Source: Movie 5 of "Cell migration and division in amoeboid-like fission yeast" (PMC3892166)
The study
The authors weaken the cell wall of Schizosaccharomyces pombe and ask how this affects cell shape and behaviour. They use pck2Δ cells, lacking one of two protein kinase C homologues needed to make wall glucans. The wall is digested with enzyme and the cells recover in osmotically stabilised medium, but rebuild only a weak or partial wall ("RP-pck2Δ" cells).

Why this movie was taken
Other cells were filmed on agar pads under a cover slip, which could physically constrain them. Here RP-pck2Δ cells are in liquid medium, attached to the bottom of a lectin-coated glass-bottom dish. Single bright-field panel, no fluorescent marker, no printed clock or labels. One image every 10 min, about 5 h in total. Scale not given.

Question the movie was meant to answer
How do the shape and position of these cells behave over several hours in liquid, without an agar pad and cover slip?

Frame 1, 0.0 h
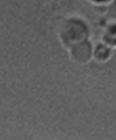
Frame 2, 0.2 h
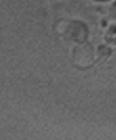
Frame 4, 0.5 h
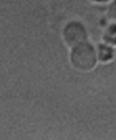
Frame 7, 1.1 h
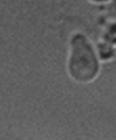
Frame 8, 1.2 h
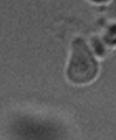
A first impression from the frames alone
Each protrusion is fed through its own constriction, and the first waist is dish-fixed as well as the second shoulder. Seen: the notes call only the second shoulder fixed. By eye, the first waist (frames 1 to 6) also stays at nearly the same place on the dish, beside its fixed neighbours, while the lobe behind it shrinks and the lobe ahead fills. The shoulder does the same in frames 12 to 17 and becomes the root of the sleeve's inner edge. The bleb then has its own narrow neck. At the focus of frames 24 and 27 the sleeve's outer edge can be traced toward the first waist, as if the remnant were a chain of chambers. Established: a glucan wall can hold a local diameter against pressure. Inference: the cell may move by repeatedly herniating through a hole in its latest casing, with the hole rim left as a rigid collar, rather than by continuous tip growth.

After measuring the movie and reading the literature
Weak-walled yeast leaves a cast with a neck
In one weak-walled fission yeast cell, the first waist it squeezes through stays put on the dish and the empty skin left behind still narrows near that place, which fits the authors' own account of cells flowing out through holes in a wall that breaks and is partly rebuilt.

What cannot be tested comes first: there is no wall stain, electron microscopy or stiffness measurement, and this is one cell with three openings. Only 1 of 3 is a two-sided constriction shown to be fixed.

The cell belongs to a weak-walled fission yeast mutant that pushes out lobes and creeps. The first reader proposed that every lobe passes through its own dish-fixed constriction and that the cell herniates repeatedly from its latest casing, leaving rigid collars in a chain of chambers.

The first waist is fixed. After registration, its right notch stays within 4.5 px from frame 1 to 7, while the rear pole advances 11.5 px and the front about 22 px by frame 6. At s = 32 the width stays at 19-20.5 px, while rows behind shrink and rows ahead widen. The left notch was found only in frames 3-5, and frame 1 is no narrower at the waist than in its front lobe. The neighbour by the waist is not a fixed landmark.

The remnant keeps a narrowing: about 25 px wide above, 13-15 px in the middle, 22-26 px below, in both halves of the late movie. Its right notch matches the living waist; its left one lies 4-8 px ahead. So the stated refutation, a moving waist or a smooth tube, did not occur here.

The general claim fails to hold. The second opening is a one-sided shoulder only 13% narrower than its lobes, and its lobe starts as a broad bulge. The bleb's base is out of focus. The flank ahead of the waist is just as still from frame 3. The remnant's narrow part is a tube about 14 px long, part of which shrank from 19 to 14 px. A thin cast that relaxes explains this at least as well as a stiff rim.

Other movies, by eye: Movie 2 shows a rear membrane receding inside a still, open casing, and Movie 4 a rounded chamber joined to a second sleeve. Movies 1 and 6 show neither.

The paper already gives the mechanism: outflow through a hole, partial wall on the protrusion, new rupture there, rear detachment and a trail of presumed wall. Figs 1E, 2A, 6 and S3A show waists, emptied casings or necks. What remains is a measurement on one waist, a direct consequence of that mechanism. Extrusion through wall lesions is also known in bacteria. Low interest.

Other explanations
1. A locally stiff rim or collar at each hole, one chamber per hole: about 10%. For: waist width held while rows ahead widened (frames 1-3) and rows behind shrank; right notch kept in the remnant. Against: 1 of 3 openings; no special stillness after frame 3; tube-like narrowing.
2. Continuous tip growth of one tube: about 5%. For: the second lobe starts as a broad bulge without a neck (frames 9-12). Against: stationary waist, emptying rear, separate later bleb.
3. Waist imposed by the dark body or debris on the right: about 5% as sole cause. Against: the left notch and the shoulder face free medium.
4. Failed division furrow as the origin of the first waist: about 10%. For: frame 1 looks like two compartments. Against: the rear empties through it and it does not close. No ring marker. Compatible with the main explanation.
5. Drift or focus artefact: under 3%. Registered; both halves of the late movie agree.
Not mutually exclusive.

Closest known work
Nearest: PMC3892166 (opened; source): same hole, outflow, rear detachment, re-walling and trail. Left as new: only the measurement that one waist is dish-fixed and persists in the remnant. PMC9981463 (opened, passages): turgor-driven extrusion of bacterial L-forms through wall lesions; no repeated casing or migration. PMC3240611 (opened, passages): spheroplasts regrow wall and a tip-like growth zone; no casings in the passages read. PMC5863765 (opened, passages): actomyosin rings in spheroplasts. PMC4244569 (abstract only): L-form blebbing and tubulation.

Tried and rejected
Halo-fill segmentation leaked in frames 3-6 and 16 and was ragged in 13. The first notch finder hit its search limit on the right side (s = 20, frames 3-6) and put the frame 1 minimum at 37.5, in the front flank; replaced by the depth-below-chord test, which still failed on the left in frames 1 and 6. Minimum widths in frames 7-8 fell on the rear pole. Row-edge shoulder values in frames 9-10, 12, 16 and 17 onward jump and were not used. Movie 2 profile gave no clear narrowing because the left edge is noisy. Bleb neck not measurable.

